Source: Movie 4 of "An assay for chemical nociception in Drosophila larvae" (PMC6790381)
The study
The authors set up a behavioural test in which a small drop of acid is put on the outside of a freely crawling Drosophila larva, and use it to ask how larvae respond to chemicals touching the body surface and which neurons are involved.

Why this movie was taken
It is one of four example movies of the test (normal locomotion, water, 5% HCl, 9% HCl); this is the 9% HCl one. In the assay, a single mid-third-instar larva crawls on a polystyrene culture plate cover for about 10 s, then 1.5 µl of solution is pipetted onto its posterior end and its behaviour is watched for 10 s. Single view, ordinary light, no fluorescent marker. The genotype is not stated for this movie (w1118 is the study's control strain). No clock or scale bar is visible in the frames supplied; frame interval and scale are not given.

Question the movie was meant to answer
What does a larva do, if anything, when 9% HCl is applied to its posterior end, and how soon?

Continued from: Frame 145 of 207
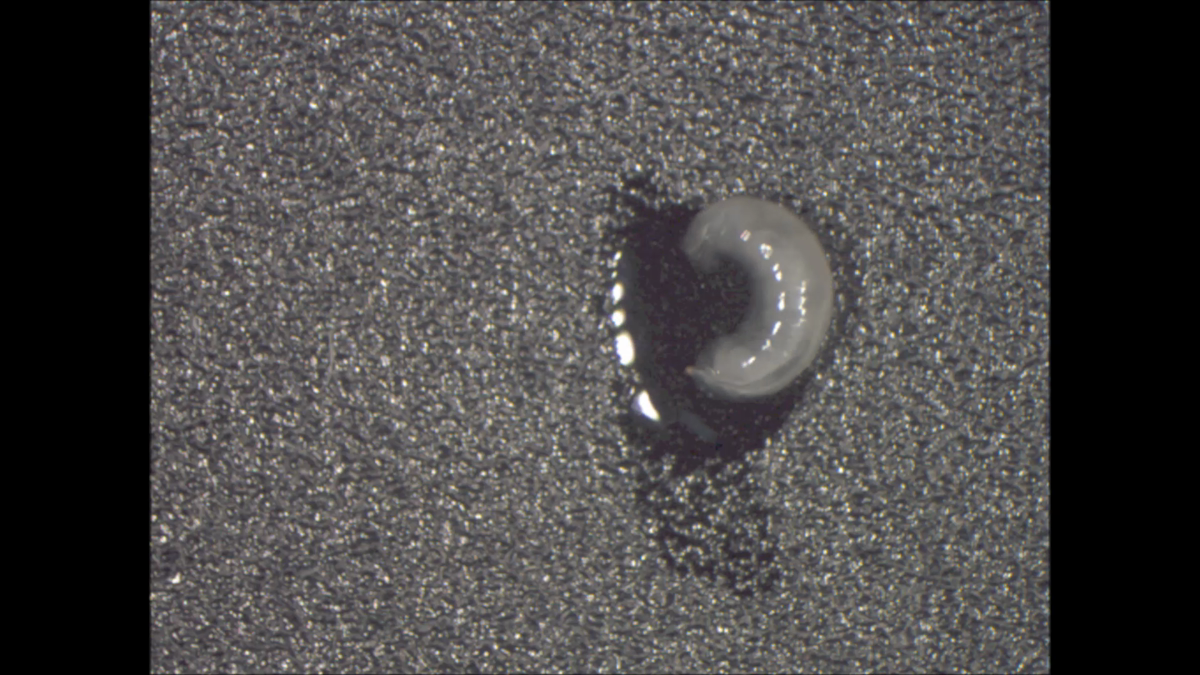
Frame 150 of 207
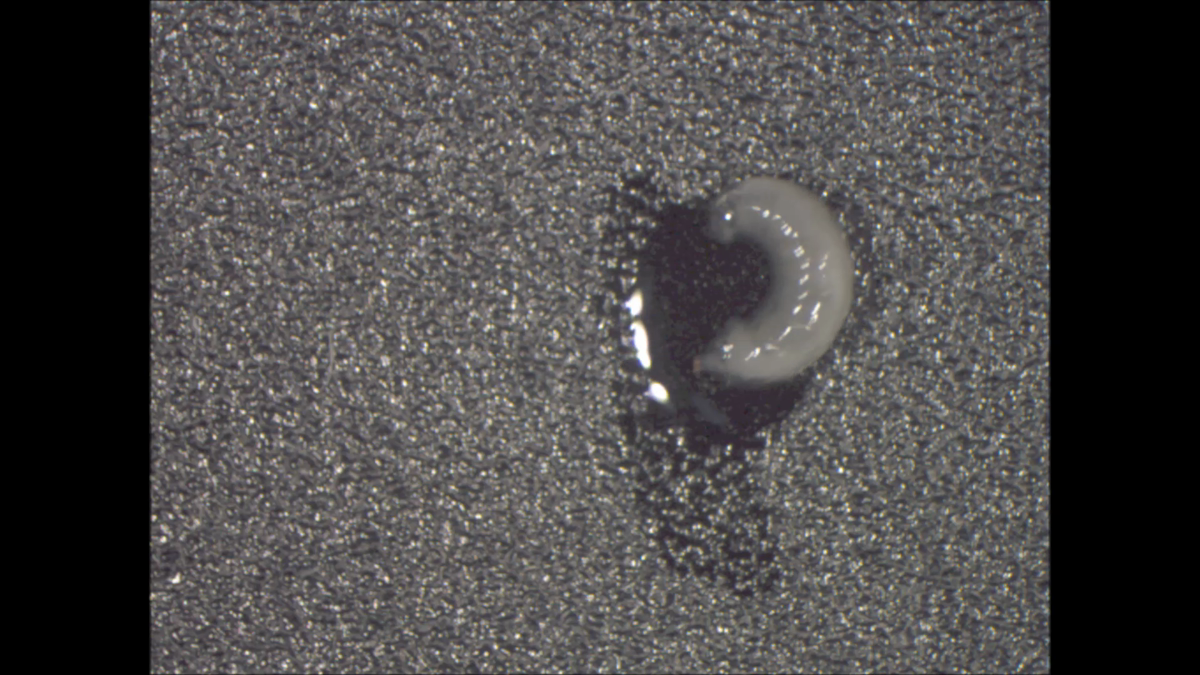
The larva keeps rolling in the same direction, carrying its dorsal surface over the convex side and probably underneath. The paired tracheal lines near the tail lie along the outer flank at frames 145 to 146, are only faintly visible at its edge by frame 148, and are lost by frame 150, so side or belly cuticle probably now faces up. The posterior spiracles also change aspect, from a thin point to a blunter, broader tip, as expected if the tail turns with the trunk, although the tail could also be twisting or extending.

The C-bend hardly changes, so longitudinal muscles are probably still taking turns on the concave side as the body rotates. The whole body now shifts by roughly a third of its width toward the convex side and headward, matching the roll direction. That is still less than a no-slip quarter turn would give. The drop's far edge retreats as the larva moves, so liquid probably clings to it and keeps its cuticle exposed to acid.

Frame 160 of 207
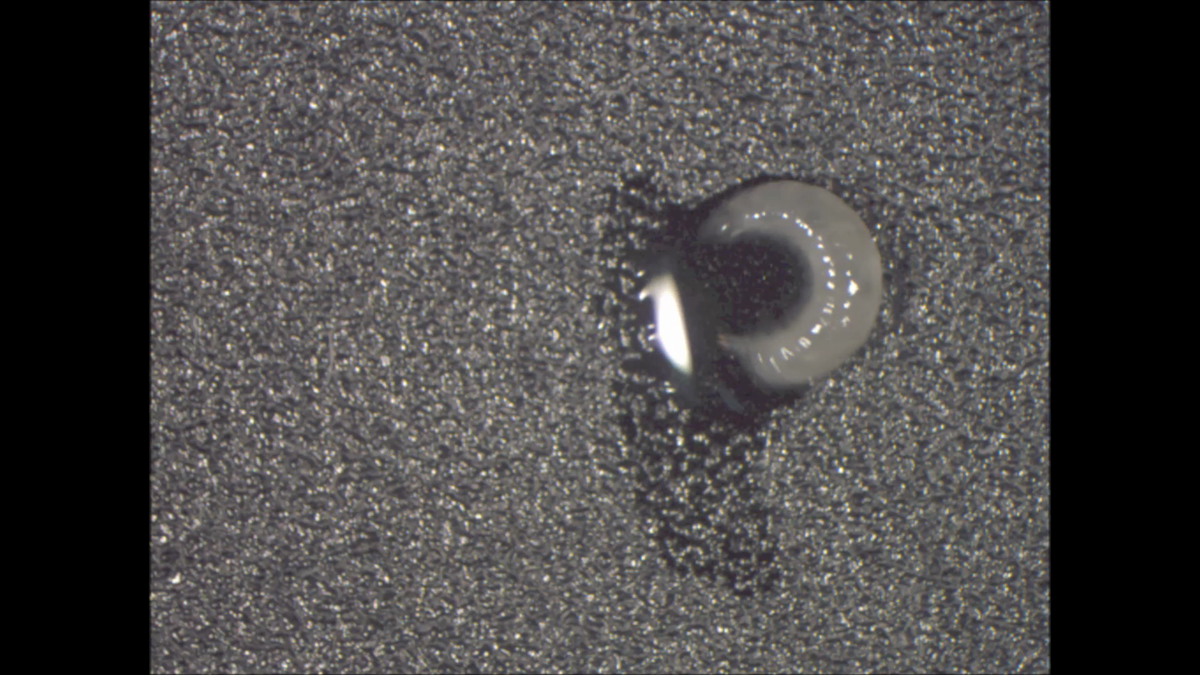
The larva keeps rolling and tightens its C into a nearly closed ring by about frame 155, so the escape program is repeating rather than fading. The dorsal surface, lost over the convex side by frame 150, now probably faces the plate. No tracheal lines cross the upper surface, which instead carries short glints repeated from segment to segment. These could be ventral denticle belts or simply segmental folds, so a belly-up view is likely but not proven.

Around frames 156 to 158 the tail draws out into a thin tip with a pair of short lines beside the spiracles. They end close to the tip and do not continue along the trunk as the tracheae did at frames 135 to 138, so they are more likely folds of the stretched tail or the spiracle stalks than the returning dorsal side. At the roughly 34 frames of the first turn, the tracheae would not be due back yet.

The trunk moves about a third of its width toward the convex side, again matching the roll direction but falling short of no-slip rolling. Inner-flank longitudinal muscles are probably shortening more strongly as head and tail draw closer. The liquid's far edge is drawn in with the animal and still fills the curve, so rolling has not yet freed it from the acid.

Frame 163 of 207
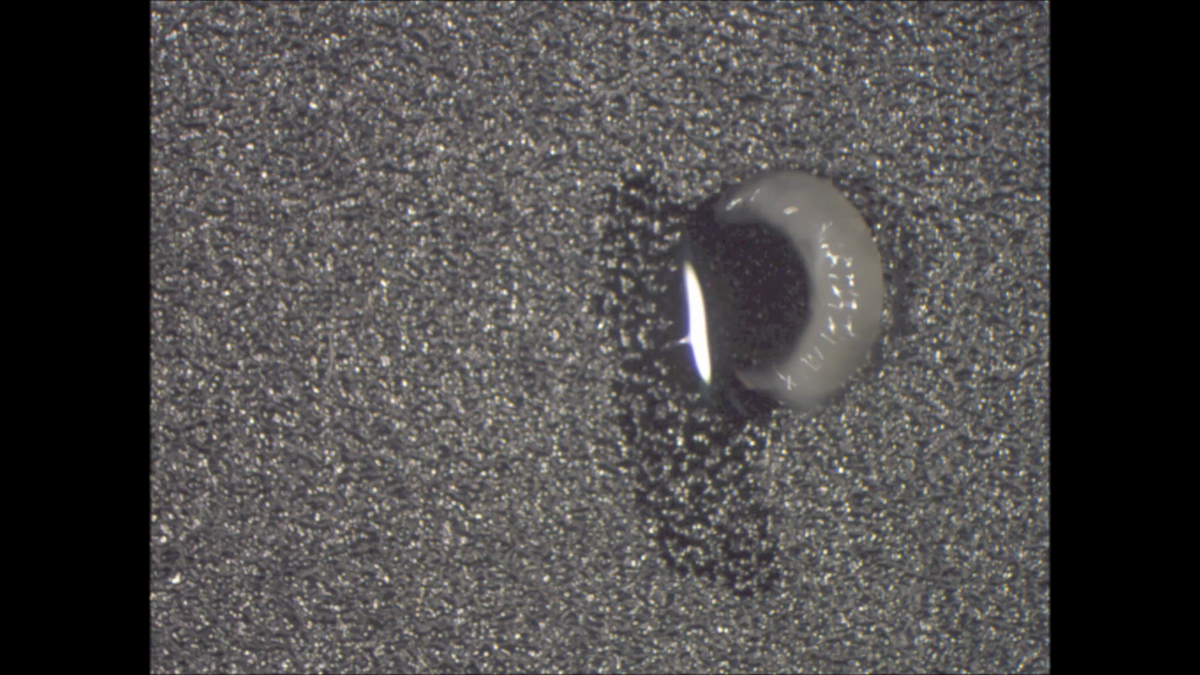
The larva partly releases its tight bend within three frames, opening the near-ring into a broad C without leaving the escape posture. The head and the brownish tail tip move apart by more than a third while the bend stays concave on the same side, so longitudinal muscles along the inner flank are probably relaxing and letting it lengthen. A similar loosening and retightening came between frames 121 and 137, so bend strength probably fluctuates during rolling, and this need not mean the response is ending.

Rotation is plausible but not directly traced here. Reflections from the cuticle folds rearrange along the mid-body, as expected if new cuticle is turning upward, but unbending would also tilt the folds. No tracheae cross the upper surface. That fits the pace of the first turn, at which the dorsal side should still be underneath or only starting up the concave side. The earlier loosening, around frame 130, likewise came a few frames before the tracheae appeared on the inner side. The convex edge barely advances, and liquid still fills the curve, so acid exposure continues.

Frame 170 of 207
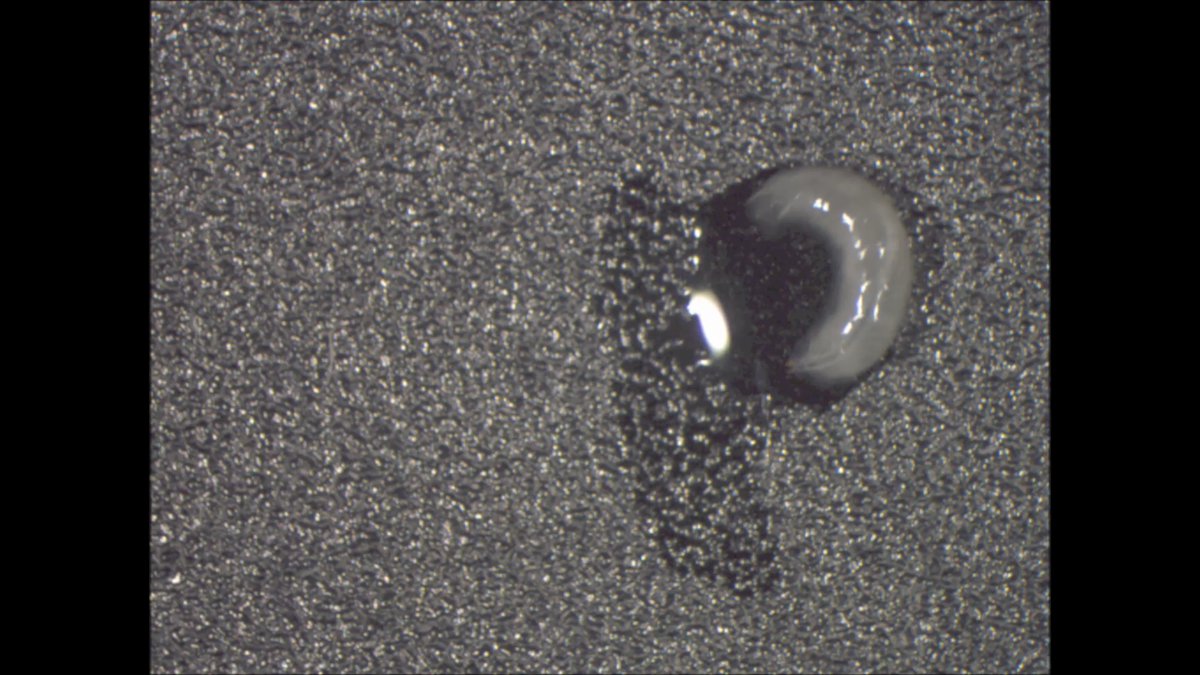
The larva keeps rolling, and its dorsal surface is now coming up again on the concave side. The tail first narrows to a brownish point. From about frame 166, and clearly by frames 168 to 170, fine paired lines, probably the tracheae, run forward from the spiracles along the tail's inner side and onto the rear trunk, where they last lay around frames 135 to 138. That implies roughly 30 frames per turn. Tail stretching could mimic short lines, but these continue well forward of the tip by frame 170. The head's rotation remains untraceable.

The opened C tightens again, its ends drawing about a fifth closer, so longitudinal muscles are probably still being recruited in turn as each reaches the inner flank. The body advances about a third of its width toward the convex side, matching the roll direction, with most of the shift after frame 164. The drop's far edge retreats and liquid still fills the curve, so rolling is dragging the acid along rather than shedding it.

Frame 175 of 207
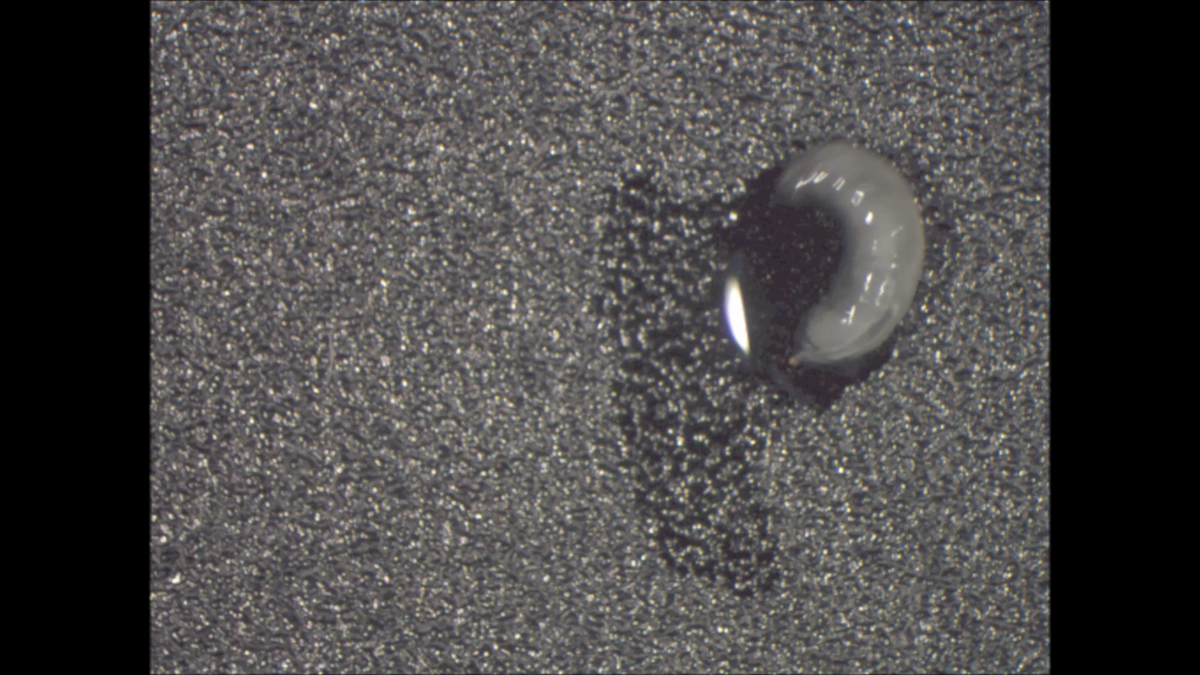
The larva completes what looks like a second full turn. At frame 170 the paired lines, probably the tracheae, lay along the inner side of the tail. By frame 172 they cross beyond its middle, and by frames 174 to 175 they run from the brownish spiracles along the outer flank, while smooth, pale side cuticle swells into view on the inner side. The same inner-to-outer passage occurred around frames 138 to 145, which supports my estimate of roughly 30 frames per turn and makes stretched folds a weaker explanation. The head's rotation still cannot be followed.

The C-bend stays about equally open as new cuticle turns through it, so longitudinal muscle contraction is probably still travelling around the circumference. The body moves roughly a quarter of its width headward and about as far toward the convex side, so it is again slipping and not gaining much sideways distance. Liquid still fills the curve, so the acid that probably drives the nociceptors has not been shed.

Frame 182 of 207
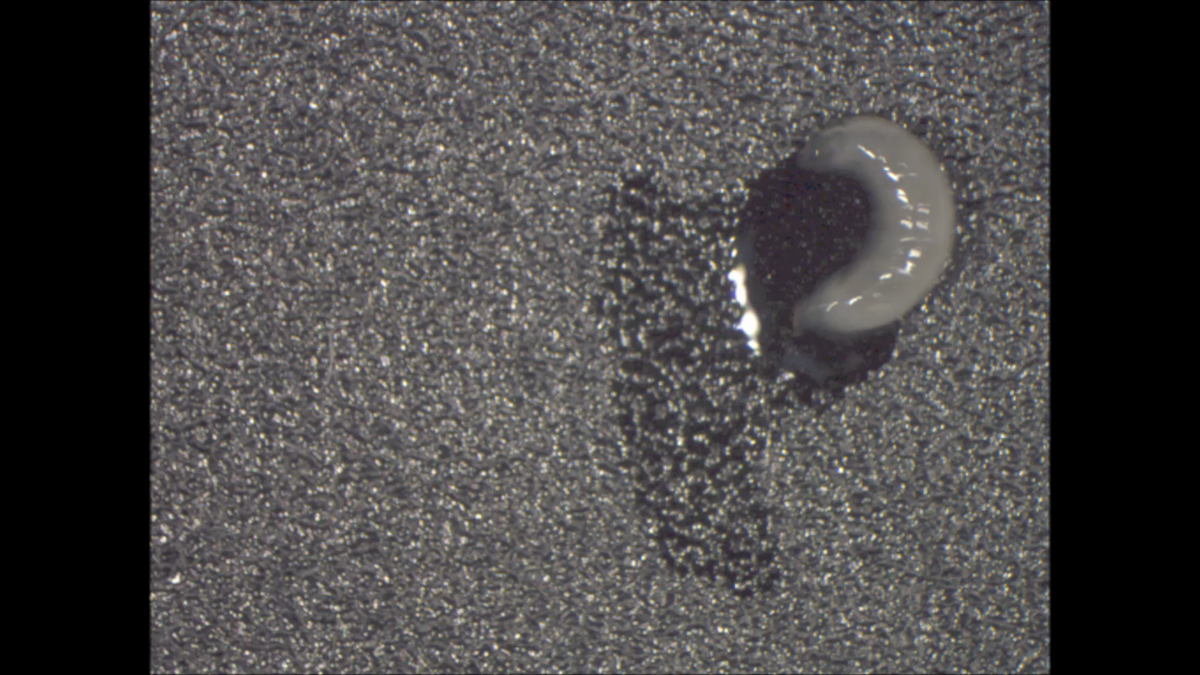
The larva goes on from its second turn into a third, rolling its dorsal surface over the convex side and probably out of view beneath the body. The paired lines, probably the tracheae, still run along the outer flank of the tail at frame 177 but fade by frames 179 to 180, leaving smooth, pale cuticle uppermost. The same disappearance came around frames 148 to 150, so this second landmark also gives about 30 frames per turn and suggests a fairly steady rhythm. Short, segmentally repeated glints now line the upper surface; they could be ventral denticle belts or just segmental folds, so they do not prove the belly is up.

The C-bend stays on the same side and about as open, so longitudinal muscles are probably still being recruited in turn around the body. The animal moves roughly a third of its width toward the convex side and also headward, again with slip. Liquid remains in the curve, so acid exposure, and probably nociceptor drive, continues.

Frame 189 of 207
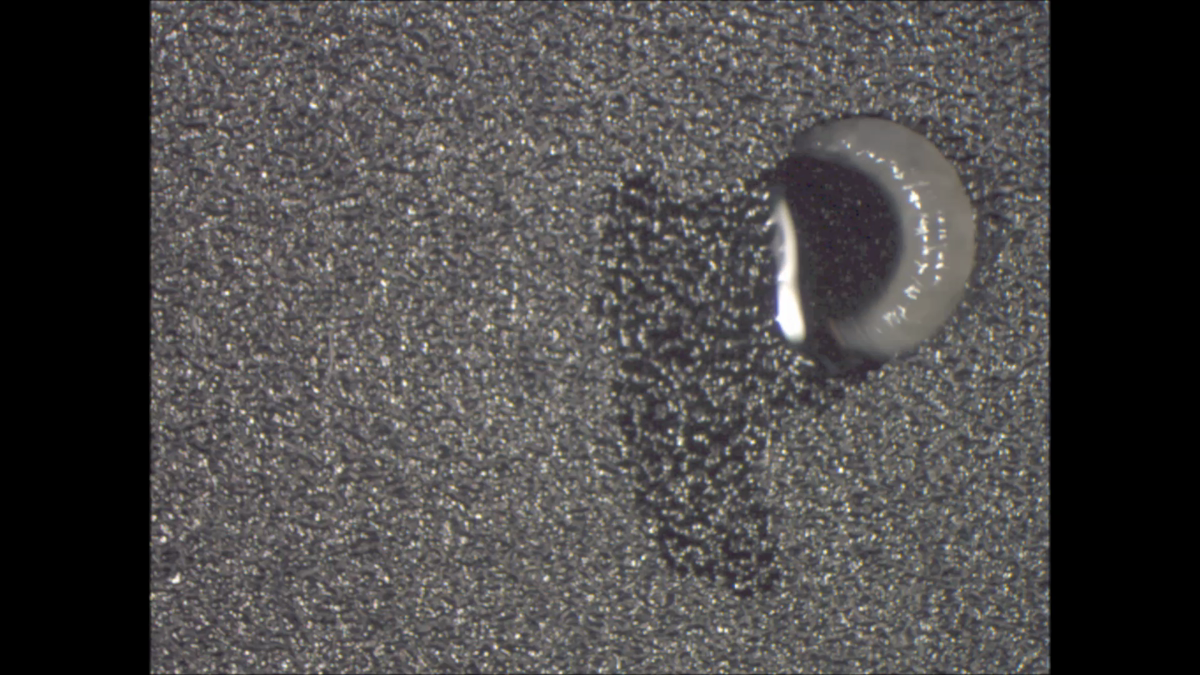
The larva stays in escape mode with its belly or side probably uppermost, midway through a turn. No tracheal lines cross the exposed surface, as expected if the dorsal side is underneath. At about 30 frames per turn, they should reappear on the concave flank around frames 196 to 200. Short glints now form two rows along several segments; they could be ventral denticle belts or cuticle folds, so the rotation is inferred here and not directly traced.

The tail draws into a brownish point by frames 184 to 185, then looks blunter by frame 189. A similar thin tail with short lines came around frames 156 to 158, about one turn earlier, so the tail probably stretches at this phase of the roll.

The C tightens a little around frame 184, then opens into a wider, slimmer arc by frame 189, so inner-flank longitudinal muscles are probably easing without releasing the bend. The trunk moves about a quarter of its width toward the convex side, matching the roll direction, and the drop follows, so acid contact persists.

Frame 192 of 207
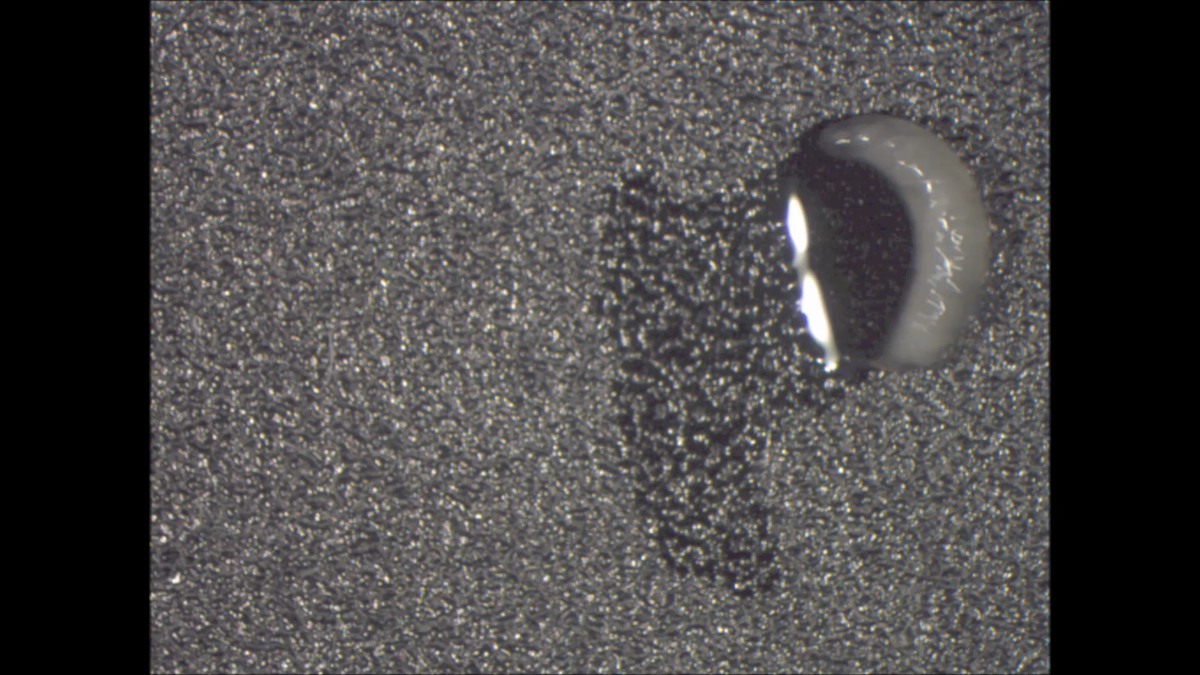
The larva loosens its C-bend further but stays in the escape posture. Its ends move apart by nearly a tenth within three frames, mainly because the tail swings outward, while the head end draws back slightly and looks rounder. Longitudinal muscles along the inner flank of the rear segments are probably easing fastest. Similar loosening came before the bend tightened again around frames 130 and 163, so this alone does not mean that rolling is ending.

The rotation is plausible but not directly traced. The two rows of glints break up into irregular wrinkles by frame 190, which could be new cuticle turning upward or folds reshaped by unbending. No tracheae are visible, and none are expected until around frames 196 to 200. The brownish spiracles shift to the inner edge of a blunter tail, which tail twisting could also produce.

The trunk moves roughly a fifth of its width toward the convex side, again matching the roll direction, and the liquid follows, so acid contact persists.

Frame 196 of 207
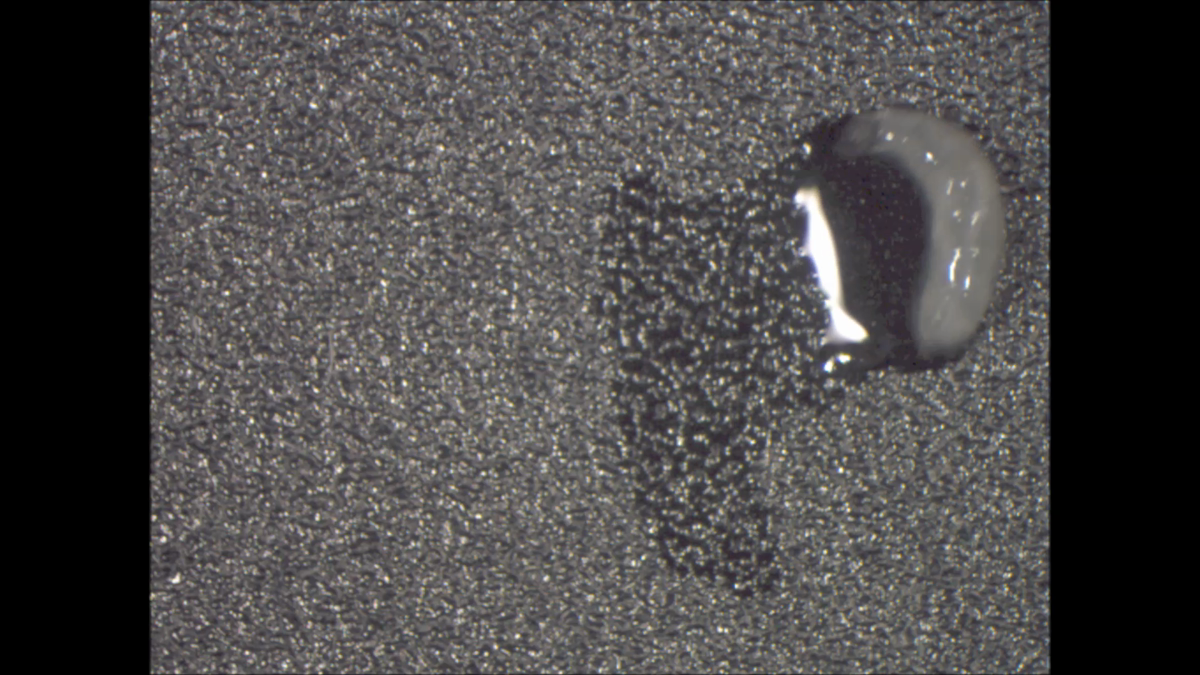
The larva is bringing its dorsal surface back up on the concave side, about where a roll of roughly 30 frames per turn predicts. The irregular wrinkles give way to smoother cuticle by frame 193, so they were probably temporary folds. Faint paired lines then appear along the inner edge of the tail at frame 195 and lie nearer its middle by frame 196. This matches the inner-to-middle passage of the tracheae around frames 138 to 140 and 170 to 172, so they are probably the returning tracheae, although tail folds could look similar.

The head also changes aspect: dark internal markings, probably the mouthpart skeleton, show through its cuticle by frames 195 to 196. This is a first hint that the head turns with the trunk, although stretching or tilting could also expose them.

The tail swings farther outward than the mid-body moves, so inner-flank longitudinal muscles in the rear segments are probably still easing, without releasing the C. The trunk advances about a fifth of its width toward the convex side, and the liquid follows, so acid contact persists.

